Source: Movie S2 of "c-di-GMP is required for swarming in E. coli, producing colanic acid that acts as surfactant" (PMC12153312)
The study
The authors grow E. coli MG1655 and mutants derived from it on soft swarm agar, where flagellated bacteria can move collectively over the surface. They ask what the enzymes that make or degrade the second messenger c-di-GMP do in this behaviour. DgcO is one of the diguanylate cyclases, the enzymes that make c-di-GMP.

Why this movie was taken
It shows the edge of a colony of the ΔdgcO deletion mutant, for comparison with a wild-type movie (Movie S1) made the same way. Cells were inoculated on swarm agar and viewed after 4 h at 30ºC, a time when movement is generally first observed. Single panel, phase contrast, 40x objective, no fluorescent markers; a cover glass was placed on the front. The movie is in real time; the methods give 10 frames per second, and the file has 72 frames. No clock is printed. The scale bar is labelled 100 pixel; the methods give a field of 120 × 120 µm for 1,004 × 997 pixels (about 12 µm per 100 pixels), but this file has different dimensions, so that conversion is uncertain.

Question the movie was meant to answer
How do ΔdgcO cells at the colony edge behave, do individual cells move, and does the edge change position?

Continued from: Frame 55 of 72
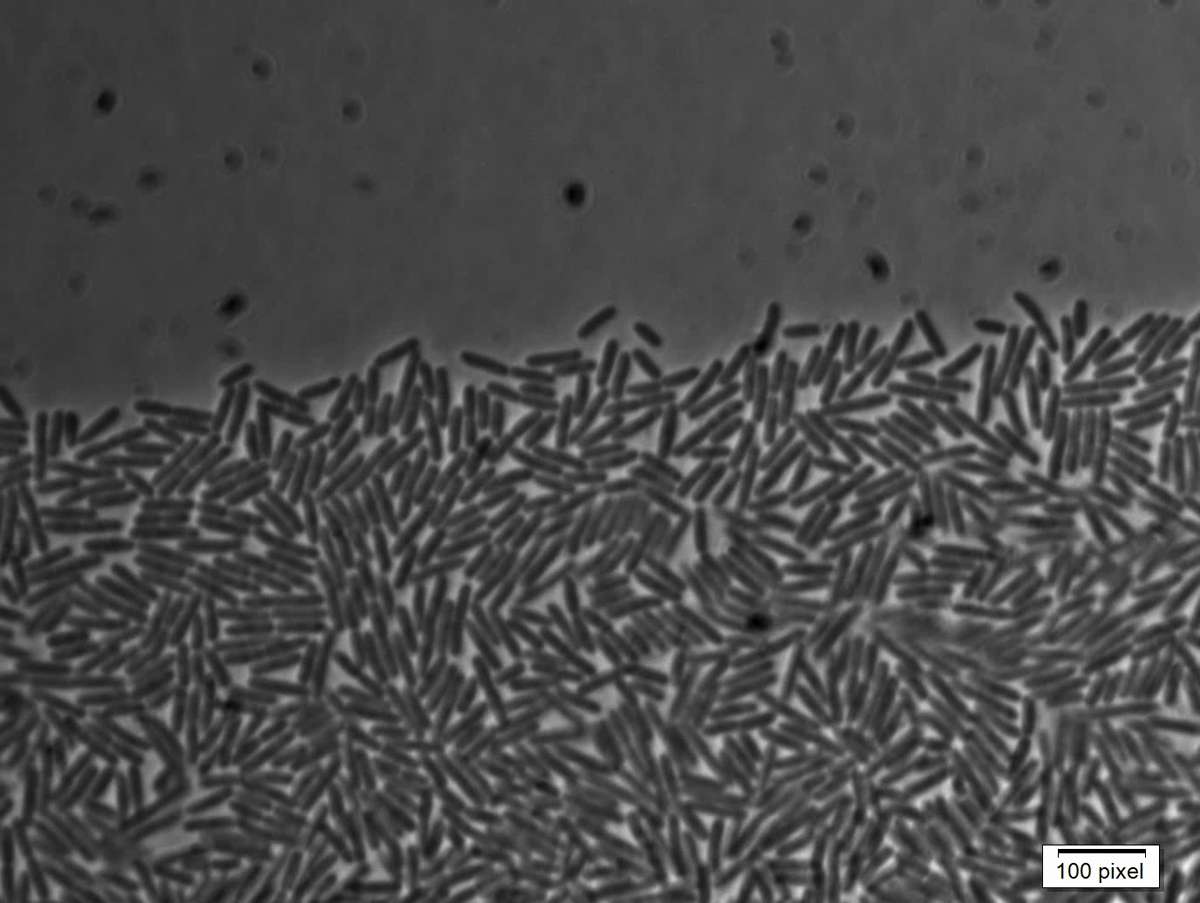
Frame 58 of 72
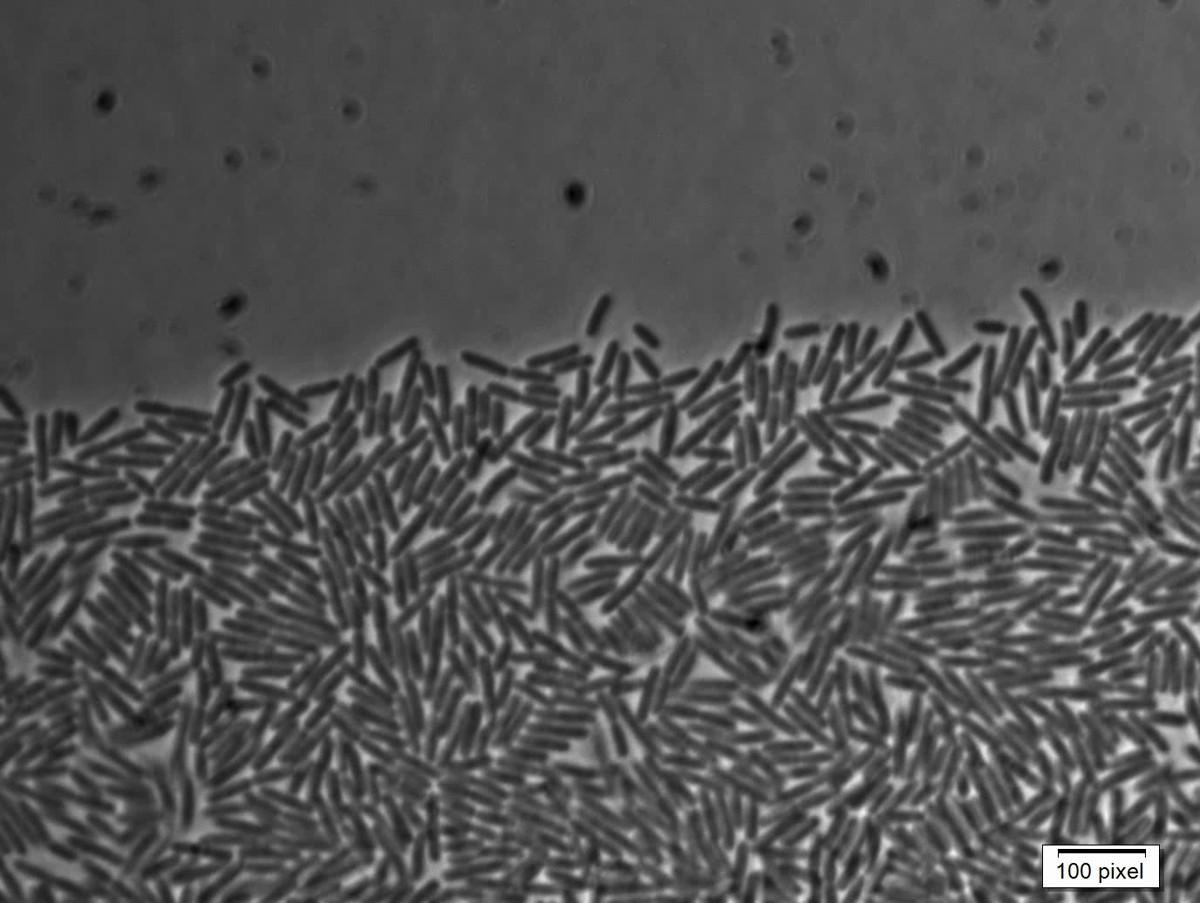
The ΔdgcO interior converts a fast stream into a broad aligned band, while one edge cell turns without its neighbours. Over the first 0.1 s the stream blurs more widely, partly because the whole view softens, and a fluid pocket opens on its edgeward side. Over the next 0.2 s the smear resolves into many rods lying nearly parallel to the border, and the pocket fills. Collisions probably align these cells as the fast motion eases. A new gap opens closer to the edge, so fluid and cells are still trading places.

Just behind the rim, the upright side-by-side stack noted earlier survives the whole interval with only a slight tilt, again showing slower exchange there.

The foremost rim cell swings from a slant to nearly upright over about 0.2 s, its outer pole moving slightly outward. It lies just ahead of neighbours that stay put, so its own flagella are a likelier cause than a shove, though unseen fluid flow could also turn it. Farther along, a curved rim cell also straightens. The front as a whole shifts by only about 1% of a cell length, so turning at the margin adds little spreading.

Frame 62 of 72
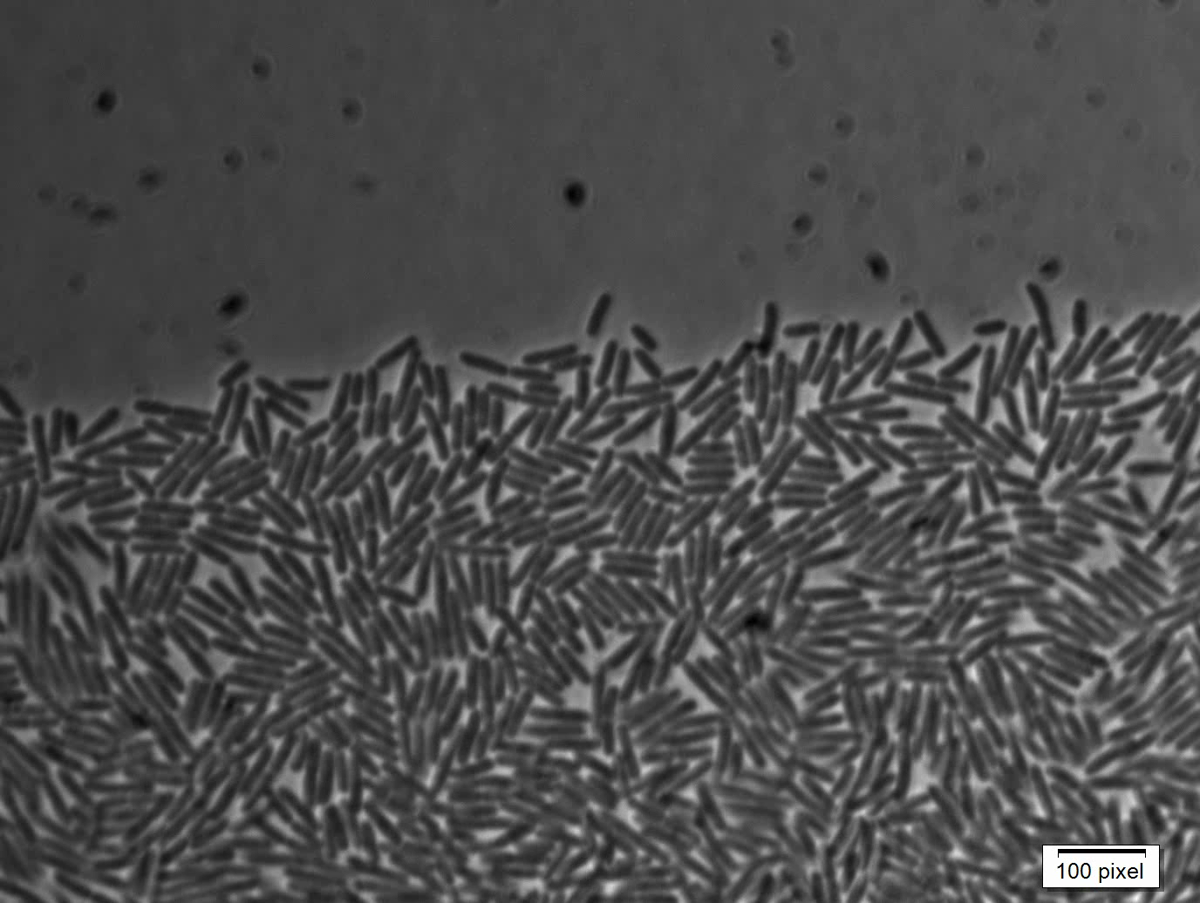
The ΔdgcO cells break up the aligned band as quickly as they formed it, and this time the disturbance dismantles packets only a few rows behind the rim. The band blurs in places within 0.1 s, then bends. By 0.4 s its rods form arched and slanted groups that meet a row of steep rods on the deeper side. Opposing packets probably deflect each other there, so order persists only in patches.

Just edgeward, an upright five-rod packet holds for about 0.2 s, then splays as neighbours crowd the adjoining fluid gap. The longer-lived stack nearer the rim also loosens and loses rods. Slower exchange there therefore delays turnover rather than preventing it. As the gap fills, others open beside it and deeper.

Farther along the colony, a smeared patch appears beside a new gap and becomes a steep stream within about 0.1 s, another brief burst.

At the rim, one cell swings nearly edge-parallel and a curved one straightens further. Several margin cells edge forward slightly, but the front as a whole gains only about 2% of a cell length.

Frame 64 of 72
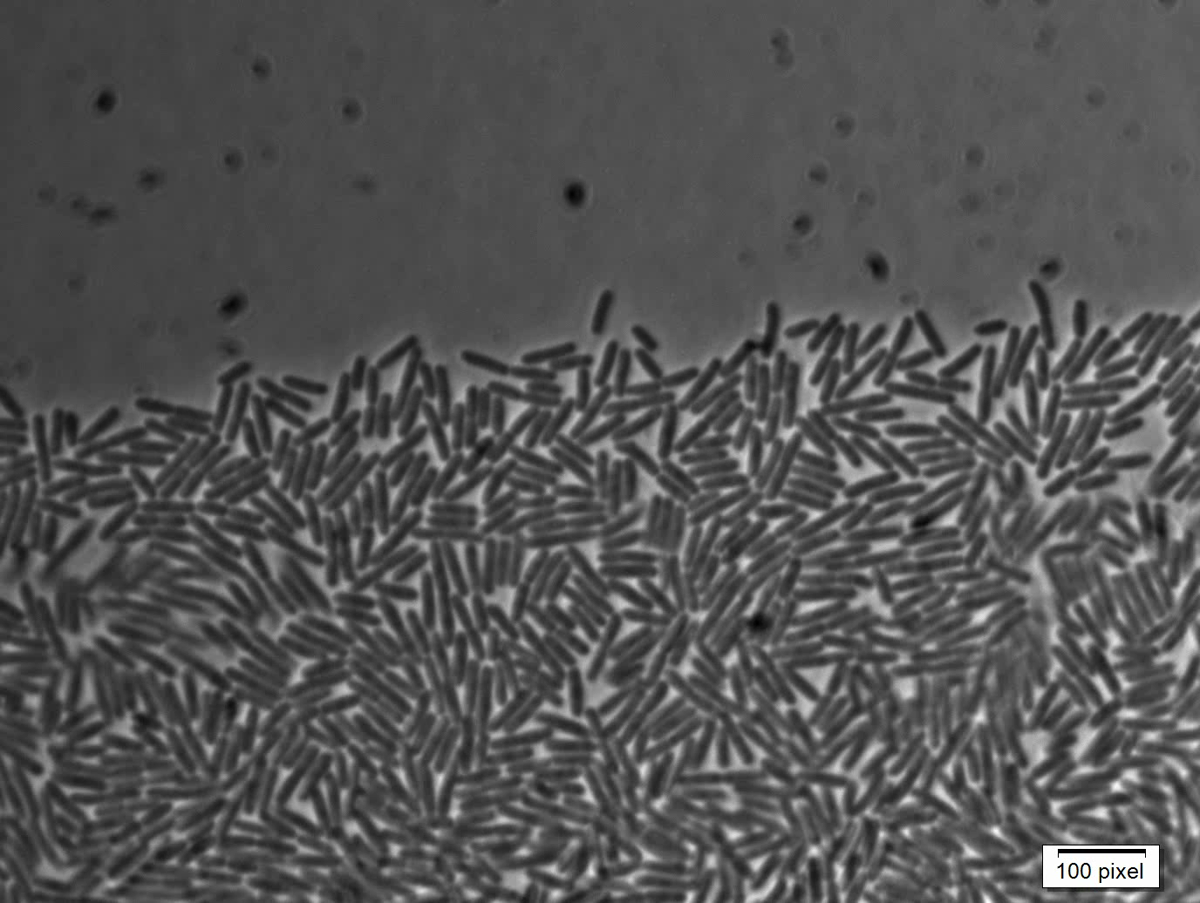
The ΔdgcO interior runs two fast bursts at once, well separated along the colony, while the cells between them stay sharply outlined. Such bursts therefore probably arise from local crowding and alignment, not from one signal or disturbance sweeping the colony; camera shake would blur every cell.

In one burst, the arched groups give way across the last frame step, nominally 0.1 s but probably longer, to a narrow, smeared lane running toward the border. It separates a band lying roughly parallel to the edge, which largely persists, from a packet of steep rods. Rods probably stream along this fluid-rich lane, where fewer neighbours block them, but the direction of travel cannot be read. Its edgeward end blurs only several rows behind the front, beside a widening gap. In the other burst, a steep stream bends into a smeared, slanted one.

Between them, a slanted packet turns upright while staying together. At the rim, away from the lane, one upright cell squeezes outward between its neighbours by nearly half a cell length, and another slides forward as it tilts. The front opposite the lane forms no bulge, and the front as a whole shifts by only 1–2% of a cell length.

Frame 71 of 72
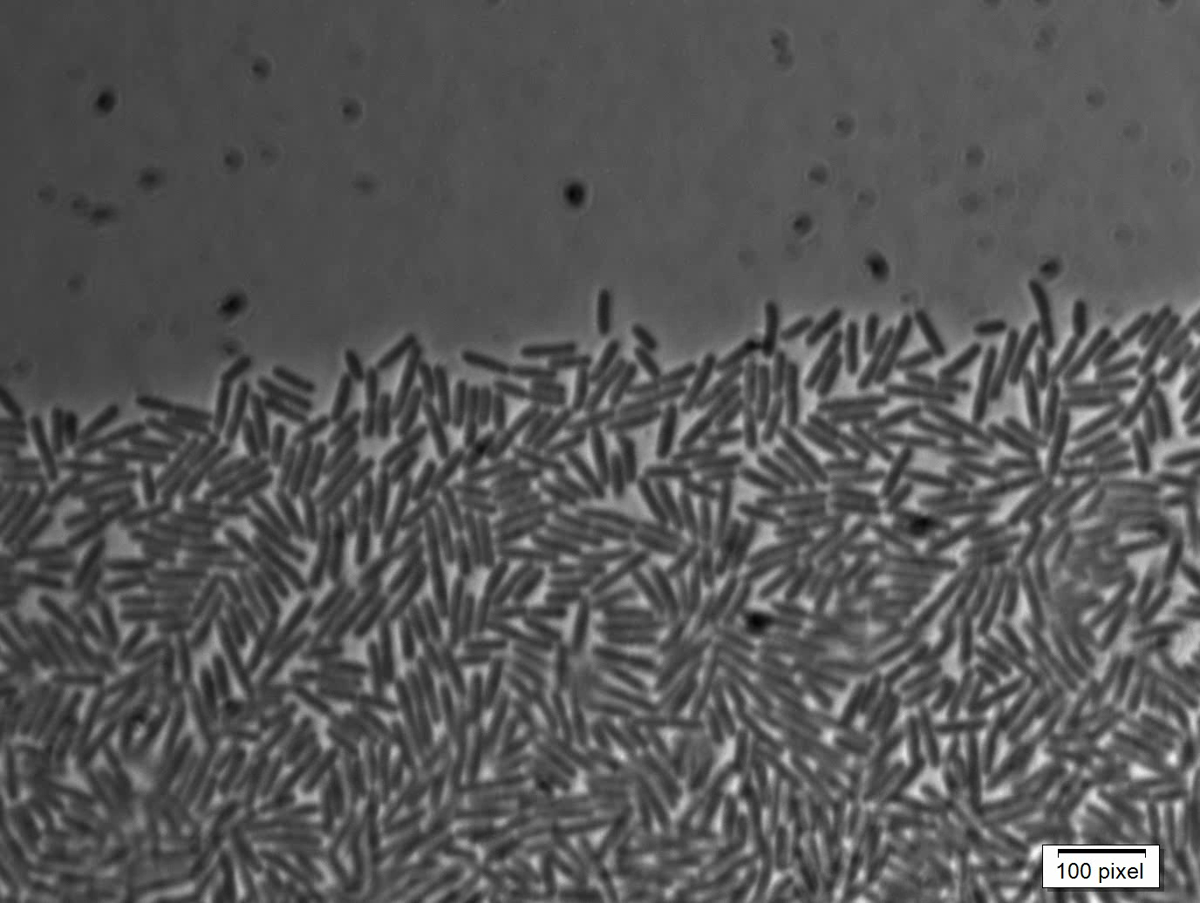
The ΔdgcO interior spends both bursts within about 0.2 s, then starts new ones nearby, so its motility remains vigorous without becoming strong outward flow. In the lane, rods blur across a wider area for 0.1 s, then resolve into short packets that fill the channel. Over the last 0.1 s, a curved, smeared group appears around small fluid pockets deeper than the sharp rows near the rim, with another blurred patch beside it. Collisions probably bend these streams, although slight defocus may add to the blur.

Cells fill one gap a few rows behind the front while another opens elsewhere. The isolated cell just ahead of the rim swings upright between two moments 0.1 s apart, then stays there; its flagella or local fluid could have turned it. Several rim rods farther along also shift or turn.

The front does not hold perfectly still. It gains about 2–3% of a cell length here, and since the start it has crept outward by roughly a quarter of a cell length, with the first few rows moving together. Pressure from the crowd behind or a slowly widening film could drive this. Loss of DgcO therefore leaves cells able to move, but this view cannot show whether it changes c-di-GMP or what slows the margin.

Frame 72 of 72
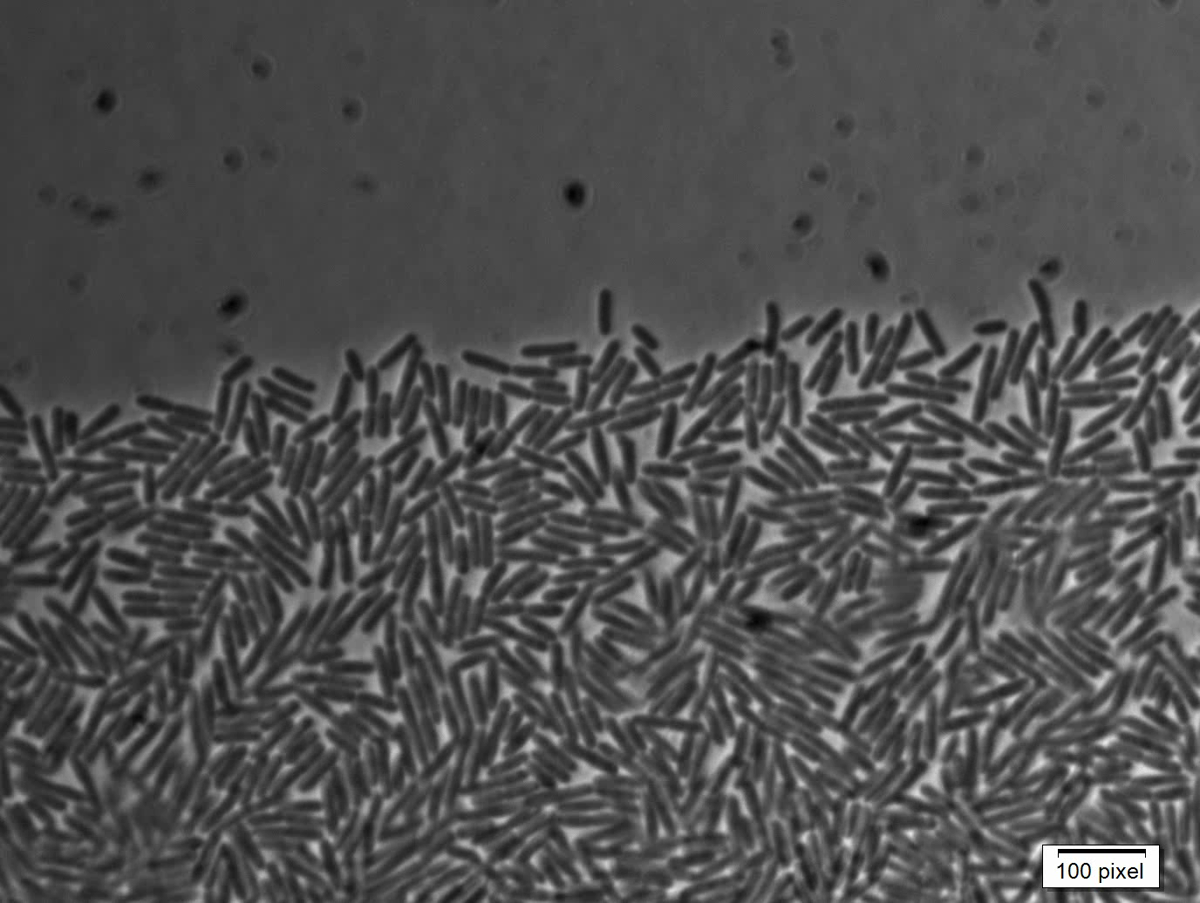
The ΔdgcO interior is still remaking itself at the last moment: within 0.1 s the curved, smeared group straightens into slanted packets. Its fluid pockets largely fill, leaving only narrow blurred streaks between rods. In the neighbouring blurred patch, most cells resolve into a slanted, side-by-side band, while a small remnant stays smeared beside a newly opened gap. Thrust probably carries these rods into alignment as fluid is displaced to one side. The whole view also looks sharper, so a slight focus shift may account for some of the lost blur.

Closer to the edge, many individual rods can still be matched one for one, and the rim cells, including the isolated one ahead of it, stay put. The movie thus ends with vigorous motility behind a front that creeps outward slowly: within single steps such as this one it looks stationary, and its gain shows only over several seconds. Seven seconds cannot show whether that creep continues or speeds up later, and only the wild-type comparison can show which part of this behaviour depends on DgcO.

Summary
Flagellar motors probably drive these ΔdgcO *E. coli* through a thin fluid film, though neither flagella nor motors are visible. Thrust, collisions and shared flow align crowded rods into packets and then pull them apart. Within the first 0.7 s (frames 1–8), interior packets broke up, turned and formed a swirl, far too fast for growth. Until the end at 7.1 s, streams, fans and fluid pockets formed and disappeared within tenths of a second, with bursts of smeared, probably fast cells at about 3.7, 4.1 and 6.3 s. Times are nominal: roughly every third step shows far more change, so frames are probably unevenly spaced. Cells and fluid mostly seemed to trade places locally.

Exchange slowed toward the border: some near-rim stacks outlasted several rearrangements behind them, although one loosened by 6.1 s. Most rim cells only pivoted or shifted by a fraction of their length. Even so, the front crept outward by about a quarter of a cell length, mostly after the first 2 s. A thinning film, surface tension, adhesion or cover-glass contact could restrain it. The system thus mixed vigorously behind a slowly creeping front.

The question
The movie answers the question clearly for these 7 s. ΔdgcO cells move vigorously just behind the edge, in short-lived groups; frames 1–8, 38–42 and 62–72 show this best. Individual rim cells also move: one swings outward in frames 24–25, a short one slides along the border by about its own length in frames 32–34, and the foremost cell swings upright in frames 55–58 and again in frames 66–67. The edge changes position only slightly. Comparing frames 1 and 72, nearly every part of the rim lies a little farther out, unevenly, from almost nothing to more than half a cell length.

Movie S1 gives the comparison. In its wild-type field, cells rearrange far less near the edge: strong frame-to-frame rearrangement begins about seven cell lengths behind the front, against three to four here. Over the same number of frames the wild-type front creeps only about a quarter as far. This fits DgcO restraining motility, but with one field per strain, local wetness or colony stage could also explain it. c-di-GMP is not reported.

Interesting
1. Mobility falls over several rows toward the rim, though unevenly. The film may thin there, or cells may adhere. I am confident of the gradient, unsure of its cause. Tracking cells by distance from the edge while measuring film depth, adding surfactant, or deleting curli and cellulose genes would separate these; omitting the cover glass would test its effect. In other *E. coli* swarms, a covering silicone sheet reportedly left spreading rates unchanged (cited in PMC7326100).

2. Some rim cells pivot while their neighbours stay still. Their motors may still turn although surface tension or a sticking pole prevents escape. The pivoting is clear; the motor activity is a guess. Labelled flagella filmed at high speed, and a paralysed ΔmotA control mixed among motile cells, would test it.

3. Fast bursts recur at separate sites, often beside fluid pockets, while cells between stay sharp. Local crowding and alignment may start them, rather than one colony-wide disturbance. I am moderately sure they are local, less sure of the trigger. Faster imaging with tracer beads could show whether alignment, density or flow changes first.

